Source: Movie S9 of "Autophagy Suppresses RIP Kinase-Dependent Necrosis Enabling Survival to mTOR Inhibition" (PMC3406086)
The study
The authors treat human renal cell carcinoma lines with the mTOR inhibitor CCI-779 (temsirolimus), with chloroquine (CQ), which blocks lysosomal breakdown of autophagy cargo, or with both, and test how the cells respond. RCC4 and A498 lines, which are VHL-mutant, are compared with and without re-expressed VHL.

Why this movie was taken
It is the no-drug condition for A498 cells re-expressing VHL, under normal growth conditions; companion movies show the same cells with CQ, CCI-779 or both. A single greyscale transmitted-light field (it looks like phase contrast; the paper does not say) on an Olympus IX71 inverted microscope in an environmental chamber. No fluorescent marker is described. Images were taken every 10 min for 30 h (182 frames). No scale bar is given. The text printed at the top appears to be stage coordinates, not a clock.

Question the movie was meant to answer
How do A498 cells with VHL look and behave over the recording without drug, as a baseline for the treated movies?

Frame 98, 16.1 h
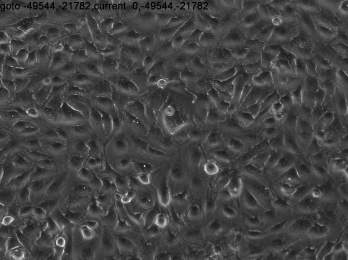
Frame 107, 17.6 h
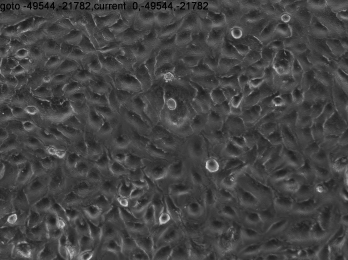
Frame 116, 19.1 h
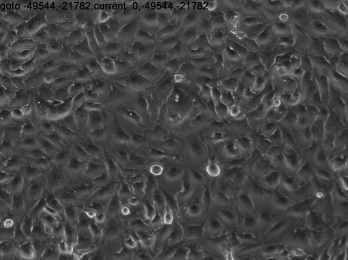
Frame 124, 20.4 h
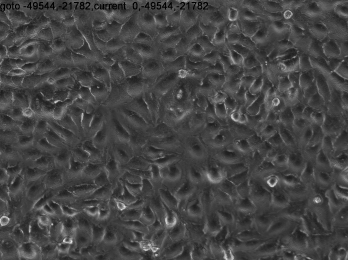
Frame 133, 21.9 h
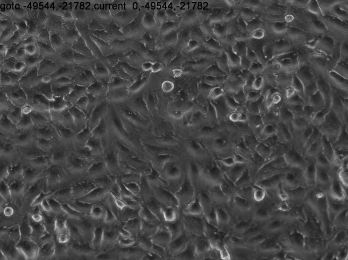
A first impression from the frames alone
The giant cell's large inclusion grows, vanishes within about one image, and smaller ones grow and shrink at the same site. Seen: scattered granules give way to one large round body from about 14.9 h, still full size at 17.9 h and gone by 18.1 h. A smaller two-lobed body swells from 20.4 to 21.4 h and is largely gone by 21.7 h, and another peaks near 22.9 h. The cell stays attached and flat. Inference: repetition in one cell fits a compartment that fills and empties (a macropinocytic, endolysosomal or other fluid-filled vacuole) better than a single engulfed body. Loss within about 10 min suggests exocytosis, rupture or collapse rather than slow digestion. If drug-free cells can do this, vacuoles in the CQ movies cannot automatically be read as drug-specific. Weakness: one cell, and contrast alone cannot show inside from on top.

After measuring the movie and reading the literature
A giant cancer cell's bubble swells and vanishes
In one drug-free kidney cancer movie, one giant flat cell slowly builds a bright bubble-like body that is lost between two pictures taken 10 minutes apart, and then builds two smaller ones at about the same place while staying attached.

The decisive tests cannot be run: with one plane, no label and 10-minute sampling, neither the location of the body nor its way of disappearing can be tested. What follows rests on one cell with three swellings.

The observation holds. In drug-free A498 cells with VHL, one giant flat cell near the centre carries small bright granules at 13.5 h. They give way to one round body by about 15 h, which swells to about 120 pixels at 17.8 h. One image after frame 109 it is gone, leaving granules near its former margin. Two granules then enlarge to 56 pixels by frame 130 and are lost by 132. A third swelling peaks at 36 pixels at frame 139 and fades over about half an hour. Growth begins earlier than the first reader stated, only one of three losses is a clean single-interval event, the peaks decline, and the second body lies about 10 pixels from the first.

A whole-field imaging fault is unlikely. No frame is duplicated, sharpness is flat across both losses, neighbouring structures are unchanged and no displaced copy appears nearby.

The best reading is a fluid-filled vacuole that grows by swelling and merging, then empties or collapses. It is brighter than the cytoplasm, as watery vacuoles are in phase contrast, and the cell remains spread. Against this, a second bright cluster dims together with body 2, body 1 is about as large as a rounded cell, and debris lands close to the third swelling. A fluid pocket outside the cell is not excluded.

Repetition was seen in 0 of 4 other movies, and in 1 of 6 large cells inspected. A single growth with abrupt loss was seen in 1 of 4: an oval body in drug-free A498 cells without VHL grows for about 2 h and vanishes in one interval. RCC4 is ambiguous. The CQ and CCI-779 negatives are weak, because the search missed the first body in the main movie.

The source paper uses these movies only to show killing by the combination. Keyword searches and Figure S1, the only figure opened and the one tied to the movies, show no mention of this. The nearest paper opened, PMC6023832, shows giant vacuoles rupturing or emptying in stimulated acinar cells; growth, merging and reversal are also known in stressed or suspended cells. What is left as new is the sequence in one untreated attached giant cell. The caution about CQ movies is fair but small: such bodies appear at most in single cells here, and no vacuole scoring of these movies was found in the paper.

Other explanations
1. Fluid pocket outside the cell (beneath it or against a neighbour, like a small epithelial dome or inward bleb) that fills and drains: about 18%. For: kidney epithelial origin, sudden drainage, large size, and body 1 lies beside a cell border at frames 105-109. Against: it arises from discrete bright granules over the cell body, and body 2 is two-lobed. Not excluded.
2. Engulfed or overlying dead-cell fragments that swell, break up or detach: about 12%. For: debris is common, bodies can leave within 10 min, body 1 is as large as a rounded cell. Against: growth in place over 2-4 h, no displaced copy within 45 px, further growth from granules. No debris is seen landing before bodies 1 and 2; debris does arrive close by at frames 135-138, so body 3 is the least secure.
3. Focus, drift, splice or display artefact: about 3%. Whole-field sharpness is flat and neighbours are unchanged; a height change of this cell alone is not excluded.
4. Rounded living cell on top, or cell-in-cell: about 2%. It begins as granules and no whole cell is seen arriving.

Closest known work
NEAREST: PMC6023832 (opened, keyword passages). Giant endocytic vacuoles in stimulated pancreatic acinar cells rupture, or fuse with the plasma membrane and empty. Same: abrupt loss of a large vacuole. Differs: secretory cells, strong stimulus, death after rupture, vacuoles of a few µm, fluorescent proof.
PMC11599563 (opened, passages): watery phase-bright vacuoles in 3T3, HeLa and chondrocytes after hypotonic or low-ion media, growing over hours, gradually lost in isotonic medium; control cells also have some small vacuoles. Same: phase-bright growth over hours. Differs: induced, many per cell, gradual loss.
PMC11542918 (opened, passages): vacuoles merge into one giant vacuole in suspended MCF-10A cells with actin inhibition; gradual breakup after reattachment. Differs: suspension, drug, no sudden loss.
PMC9944300 (opened, passages): model of giant vacuole growth and collapse within minutes in Schlemm's canal endothelium under pressure. Differs: pressure driven, minutes.
PMC9957731 (opened, passages): polyploid giant cancer cells; cell-in-cell structures, not vacuole cycles.
PMC9203271, PMC3118192, PMC4329815 (search listing only): macropinosome shrinkage and methuosis.
LEFT AS NEW: only the setting and sequence, three successive swellings in one untreated, attached giant cell that stays spread.

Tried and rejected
The first area measurement merged the body with the bright crescent of the cell; replaced by a tight local measure. A brightness-track detector was unspecific: 82 candidates in S9 and 236 in S13, mostly mitoses and cell borders. A Hessian version failed on a library argument, then ran: it ranked S9 body 2 first and found the S13 case, but missed S9 body 1 and gave 162-299 candidates per other movie. Other large cells followed as image strips showed no fill-and-empty cycle: one at upper right in S9, two in S13 and one in S11, one in S10. The S11 cell kept a stable bright dot throughout, and the S10 granule dimmed at frames 18-20 without having grown. So 1 of 6 large cells inspected, including the index cell, shows repetition. These cells were picked by eye, not sampled.

